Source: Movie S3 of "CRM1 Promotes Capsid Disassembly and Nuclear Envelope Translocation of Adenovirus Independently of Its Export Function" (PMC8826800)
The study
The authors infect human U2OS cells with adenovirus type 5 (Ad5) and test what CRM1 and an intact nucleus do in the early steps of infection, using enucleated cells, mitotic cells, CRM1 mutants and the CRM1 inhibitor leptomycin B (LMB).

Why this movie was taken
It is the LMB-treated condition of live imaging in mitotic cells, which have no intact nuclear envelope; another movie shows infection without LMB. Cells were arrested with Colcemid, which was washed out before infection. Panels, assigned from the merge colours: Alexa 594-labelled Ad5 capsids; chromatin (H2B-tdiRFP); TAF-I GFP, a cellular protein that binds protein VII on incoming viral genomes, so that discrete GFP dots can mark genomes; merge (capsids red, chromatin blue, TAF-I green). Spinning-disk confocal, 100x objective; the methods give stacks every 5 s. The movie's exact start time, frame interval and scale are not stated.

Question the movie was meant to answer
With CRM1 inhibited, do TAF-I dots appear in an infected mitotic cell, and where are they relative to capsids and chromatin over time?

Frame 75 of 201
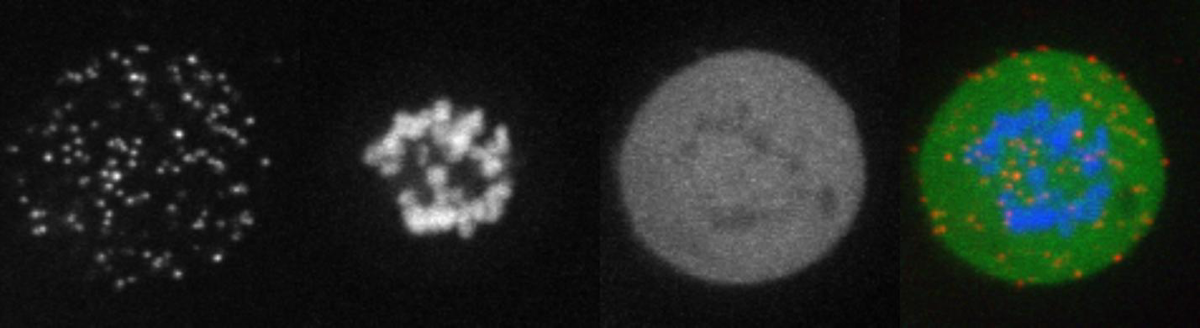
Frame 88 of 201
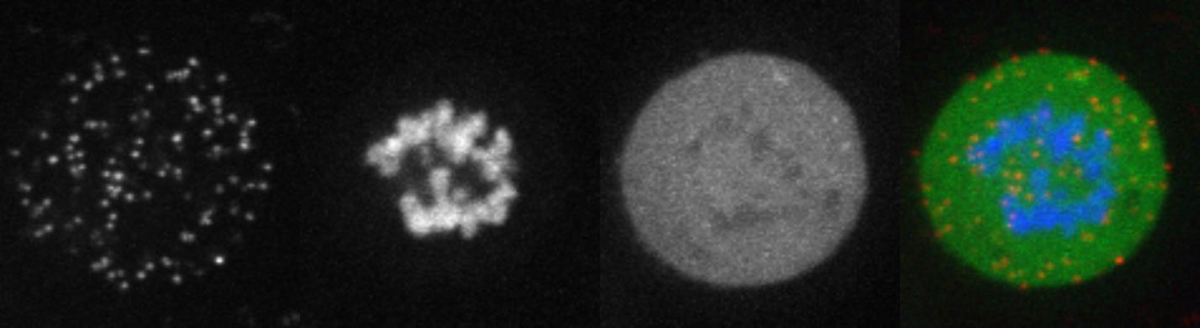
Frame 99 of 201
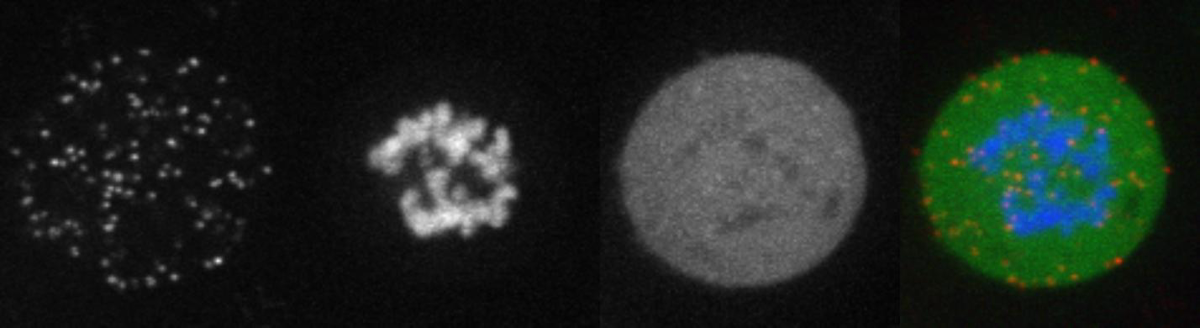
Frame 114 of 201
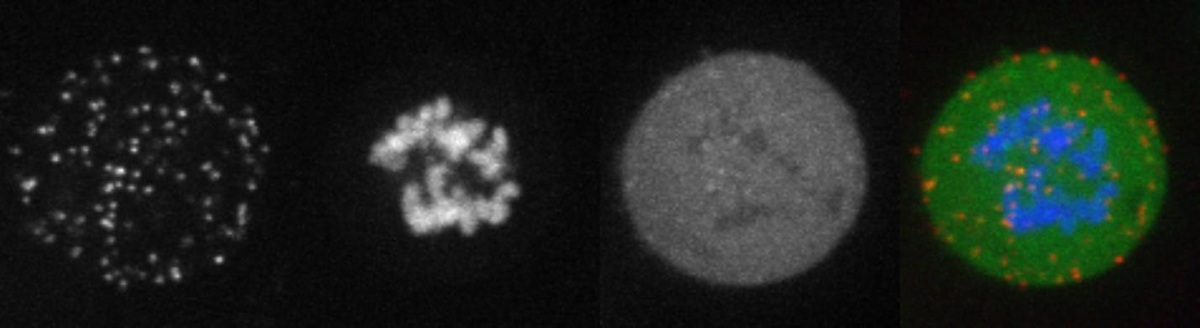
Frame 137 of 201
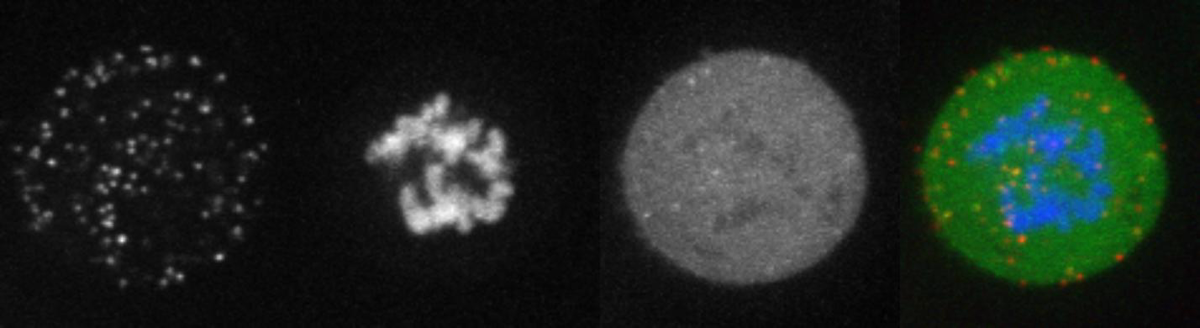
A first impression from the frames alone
Incoming capsids become stably attached at or beside mitotic chromosome surfaces and keep their places as the chromosomes shift. Early on, capsids among the chromosomes reshuffle between views. From about frames 81-99 single capsids sit on the tips of two chromosome arms and on the central piece, and they recur there to the end while the arms and piece slowly change position. Others line the lower mass as a compact row. Frame-to-frame image correlation beside the chromosomes rises from about 0.5 to 0.9, against 0.4 to 0.6 in the outer cytoplasm (earlier measurement in the notes). The background does not explain why capsids should be immobilised with no nuclear envelope to dock on. Inference: they may bind chromosome periphery proteins, stable kinetochore or spindle microtubules as the spindle recovers from Colcemid, or nucleoporins left on chromosomes. Tethering to a membrane sheet around the chromosomes would look similar.

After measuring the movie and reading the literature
Adenovirus particles progressively settle beside mitotic chromosomes
In two of two filmed dividing cells, one with and one without a CRM1 inhibitor, incoming adenovirus particles near the chromosomes gradually stopped wandering and partly moved along with them, which the source paper already describes in words but, in the parts read, does not measure.

Cells in mitosis have no nuclear envelope for adenovirus to dock on. The reader saw capsids nevertheless come to rest on chromosomes, under the CRM1 inhibitor LMB. Contact itself cannot be tested: the movies are projections about 2 micrometres deep.

The main effect is there, in one cell per condition. With LMB, capsid images over chromatin a minute apart rise in correlation from 0.30 to 0.82, while far cytoplasm goes from 0.29 to 0.44. Steps on chromatin halve, and brightness-matched capsids far away move about twice as far. Capsid density at the chromatin edge doubles. Some slowing is cell-wide, as the rim and cytoplasm gain correlation too.

Do capsids travel with the chromosomes? Partly. Local chromatin motion predicts a capsid better than whole-chromatin drift in 24 of 29 tracks with LMB and 13 of 18 without (three-minute lag). Against whole-cell drift at the four-minute lag the LMB result is not significant (16 of 26), and residual errors remain large. Capsids just off the chromatin show no clear local co-movement per track. The named examples are uneven: the central and lower-row capsids last, but the right-arm tip is empty at frames 111-121 and the upper-tip capsids change.

The cell without LMB shows the same arrest frame to frame (0.34 to 0.90), although its chromosomes move more and its one-minute correlation ends at only 0.46 against 0.39 far away. LMB is therefore not needed for the effect.

The cause is untested. I favour, at even odds, a partly exposed viral core sticking to chromatin. Centred TAF-I signal is present at 28 of 29 long-lived chromatin capsids with LMB and 14 of 17 without. Three results count against it: mobile cytoplasmic capsids carry as much TAF-I with LMB when channel lag is allowed for; a few arrested capsids lack it; and fixed mitotic cells with LMB show almost no protein VII foci at one hour (Fig 8B). Kinetochore microtubules regrowing after Colcemid are the main rival, since tubulin foci lie over chromosomes in Fig 7C; no tubulin was imaged live.

The source paper already states the observation: restricted, chromatin-associated TAF-I-positive capsids without LMB and chromatin targeting of such capsids with LMB, explained by partial genome exposure. Fig 7G, cited for this, could not be viewed. Docking on mitotic chromosomes is known for murine leukaemia virus and papillomavirus L2. What remains is a measurement, in two cells, of gradual arrest and partial co-movement. It is a modest addition.

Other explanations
1. Regrowing kinetochore or spindle microtubules: about 30%. For: tubulin foci lie over the chromosomes in Fig 7C (1 h infected, Colcemid-free), and the authors cannot exclude residual microtubules. Against: text states none remained intact; no strong pole accumulation. My earlier point that capsids just off the chromatin also follow it does not hold per track: 11 of 16, P=0.159, against whole-chromatin drift at lag 24, 6/11 and 5/9 at longer lags. No tubulin in the movies, so untested.
2. Caging in a crowded chromosome or membrane mass: about 14%. For: co-movement incomplete; capsids near but off the chromatin also slow. Against: mobile early in the same zone, density rises with time. No membrane marker.
3. Capsid shell binding chromosome-periphery proteins or chromosome-bound nucleoporins: about 5%. Nup214 and Nup358 reported soluble in mitosis; otherwise untested.
4. Imaging artefact or global slowing as the whole cause: about 1%. Rim and cytoplasm also gain correlation, but brightness-matched capsids differ by region.

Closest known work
Nearest: PMC8826800 (source, opened): same observation in words, both conditions; what is left as new is only the measurement (gradual arrest and partial co-movement, one cell each). PMC3531515 (opened, passages): murine leukaemia virus complexes switch from cytoplasmic movement to docking on mitotic chromosomes, also under nocodazole; there capsid leaves, here capsid label stays. PMC5412989 (opened, passages): papillomavirus L2 binds mitotic chromosomes, HPV18 L2 at the rim; a dedicated tether. PMC9868124, PMC8139508 (openings only): papillomavirus genome tethering in mitosis. PMC4557953 (opened; no match for mitosis words): TAF-I/protein VII method. PMC10519595 (opening only): protein VII sequesters HMGB1 in chromatin. Strunze et al. (ref 37, not opened): capsids on spindle microtubules, known only through the source.

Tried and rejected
Drift, repeated frames and bleed-through as the cause: rejected. Brightness difference: rejected. Off-chromatin capsids moving with chromosomes (pooled): withdrawn, not significant per track against whole-chromatin drift. TAF-I sorting arrested from mobile capsids in S3: lost when channel lag is allowed. TAF-I rising after arrest: slope 0.0032 per min, 95% -0.0034 to 0.0103. Permanent capsids on both arm tips: not supported. Co-movement at the rim or far cytoplasm: not testable, too little chromatin in the window.

